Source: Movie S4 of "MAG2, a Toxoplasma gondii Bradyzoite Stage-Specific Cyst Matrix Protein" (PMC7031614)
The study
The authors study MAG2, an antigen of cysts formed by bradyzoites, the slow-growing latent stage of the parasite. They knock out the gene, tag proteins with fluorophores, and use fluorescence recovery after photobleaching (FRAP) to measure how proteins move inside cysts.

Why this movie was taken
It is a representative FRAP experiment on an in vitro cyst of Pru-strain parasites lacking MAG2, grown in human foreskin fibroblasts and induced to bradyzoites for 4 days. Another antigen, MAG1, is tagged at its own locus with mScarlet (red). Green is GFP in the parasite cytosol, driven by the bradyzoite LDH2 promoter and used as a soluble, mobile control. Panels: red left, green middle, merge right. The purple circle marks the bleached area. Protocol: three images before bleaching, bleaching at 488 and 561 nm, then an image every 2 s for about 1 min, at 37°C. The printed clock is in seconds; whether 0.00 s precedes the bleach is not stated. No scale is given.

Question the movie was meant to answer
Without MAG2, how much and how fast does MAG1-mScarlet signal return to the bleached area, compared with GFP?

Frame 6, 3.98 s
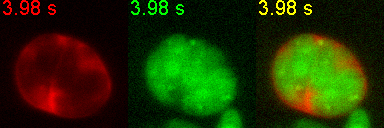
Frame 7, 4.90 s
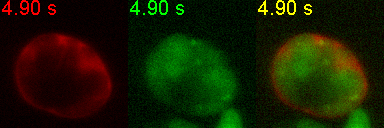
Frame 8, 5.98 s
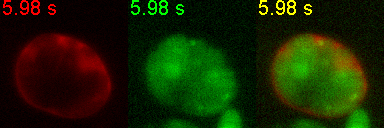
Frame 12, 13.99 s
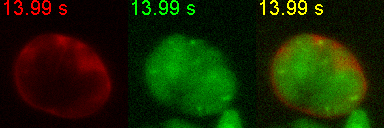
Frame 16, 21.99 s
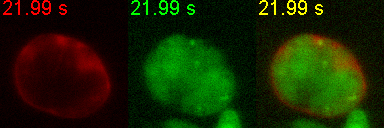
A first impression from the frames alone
Parasite GFP levels across the cyst over tens of seconds, suggesting slow cytosolic links between bradyzoites. Seen: after the early rebound, the bright far-side GFP focus falls while parasites beside the pocket rise, the cyst total stays nearly level, and the change fades by about 35 s. Known: GFP diffuses through one parasite-sized cell in about a second or less, and earlier work cited in the notes found bradyzoites in early in vitro cysts linked mainly two by two. Inference: a time constant near 12 s over a distance of several bodies suggests either a wider network with narrow necks or long chains of parasites in 4-day cysts. Reversible GFP switching could explain a rise but not the matched fall. Drift in focus or rotation of bodies could mimic the pattern, and individual parasites are not resolved.

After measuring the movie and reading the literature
Slow sharing of GFP within young Toxoplasma cysts
After one spot of a 4-day Toxoplasma cyst was bleached, green protein slowly fell in one part of the cyst and rose in another over about 40 seconds, as expected if some of the parasites still share cytoplasm through narrow links, but the movie cannot tell joined pairs from a wider network.

What the movie cannot test comes first: individual parasites are unresolved, only one plane is seen, the bleach spot is broad, and there is no fixed or unbleached cyst. So links between parasites are inferred, and pairs cannot be told from a network.

Toxoplasma parasites dividing in one vacuole can stay joined and share cytoplasm. Earlier FRAP found this in tachyzoites, two by two in early bradyzoite cysts, and not in mature ones. Movie S4 carries soluble GFP as a mobile control, and so allows a look at sharing in a 4-day Pru cyst.

The observation is real. After a fast rebound, the far focus falls from 0.77 to 0.59 of its pre-bleach level while the body beside the pocket rises from 0.40 to 0.64. Of 29 blocks, 7 rise, 8 fall and 14 do neither; drift alone would give 2. The main spatial mode has a time constant of 16.7±0.6 s, not 12 s. The image returns towards its pre-bleach pattern, r 0.51 to 0.85, which shifting, rotating or blurring frame 8 does not reproduce.

Measurements against a strong reading: raw gain exceeds loss, 21,306 to 12,490, so the exchange is not closed within the plane. Many regions scarcely change, late levels still spread from 0.88 to 1.20 of the mean, and the two rising and two falling patches are what a few joined pairs would give. The two cysts that even out most also drift most.

Among the other GFP movies, 1 of 3 repeats the effect, S2 (16.9±1.8 s), though its block test does not beat drift (3 of 9 blocks against 2). S1 is partial (5 of 24). S5 shows none (0 of 20) under the same protocol, which speaks against light-induced GFP changes as the cause. S2 has MAG2, so the knockout is probably not required, but with one cyst per strain this is not a test.

The best explanation is slow exchange of GFP between some bodies through cytoplasmic links, about 80% likely. That groups exceed two parasites is about 40% likely. Narrow necks are inferred; uniform diffusion fits poorly.

The source paper shows this cyst in Fig 3D but plots only the bleached circle, with a GFP equilibrium time near 1 s; I found no mention of sharing between bradyzoites. Frénal et al. 2017 is nearest. What is left as new is modest: a Pru case with kinetics, and cyst-to-cyst variation. Bleaching one parasite in 3D with a membrane marker would decide its extent.

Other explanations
1. Links only in pairs, or mixing within long or dividing bodies partly out of plane: about 45%, and not excluded. Two rising and two falling patches, with 14 of 29 blocks unchanged, is what a few pairs would give. This is the reported state for days 1-6.
2. Drift, rotation or focus change: about 8%. Drift, ±5° rotation, blur, and any shift up to 4 px of frame 8 fail to give the observed r 0.853 and ratio 0.827 (best shift 0.686); red is stable (r 0.996). Against me: the two cysts that equilibrate most also drift most (1.6-1.7 px vs 0.3-0.7), S2 blocks do not beat the drift null, and 3D rotation was not tested.
3. Reversible GFP switching: about 3% for the slow phase. Likely part of the f7-f8 jump, since outside bodies jump 0.82 to 0.97; cannot explain the fall.
4. Imaging bleach: about 2%. Total is not falling in S4; it is in S1 (0.76 to 0.70), where only total-normalised changes are used.
5. GFP moving through the matrix: about 3%. Red CV 0.384 to 0.354, but MAG1 is poorly mobile and so a weak control.
The pair reading lies inside the 80% for exchange in part, so these are not exclusive.

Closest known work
Nearest: PMC5477499, Frénal et al. 2017 (opened; its Fig 10 caption read, image and movies not seen). GFP FRAP: tachyzoites recover in about 1 min with concomitant loss in neighbours, MyoI/MyoJ-dependent; early in vitro ME49 cysts (days 1-6) connected two by two; progressively lost after day 6; none in brain cysts. Same: slow cytosolic GFP exchange in young in vitro cysts. Left as new: Pru strain, with a kinetic value in one MAG2-knockout cyst and one MAG2-positive cyst, and a possible difference in extent between cysts; wider-than-pair links are not shown.
PMC5375643, Periz et al. 2017 (opened): actin-dependent GFP exchange between parasites in a vacuole, recovery as soon as 20 s; word search found no cysts or bradyzoites.
PMC6372287 (opened): FRM3 maintains such exchange, plateau about 1 min; passages returned show tachyzoite FRAP only.
PMC6785269 (abstract only): parasites stay connected without a normal residual body.

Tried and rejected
Shift, rotation and blur nulls on frame 8: do not reproduce S4. Block test against a drift null: supports S4 (15 of 29 vs 2) but not S2 (3 of 9 vs 2). Cyst-wide convergence: narrowed, as 14 of 29 blocks do not change and late values still spread 0.88-1.20. Matched gain and loss: rejected in raw values. Uniform diffusion as a full model: rejected; values for D of 8 and above in a check were numerically unstable and discarded. MAG2 dependence: not testable with one cyst per strain. Counting parasites or links: not possible, bodies unresolved. First registration script failed, rerun as a check.

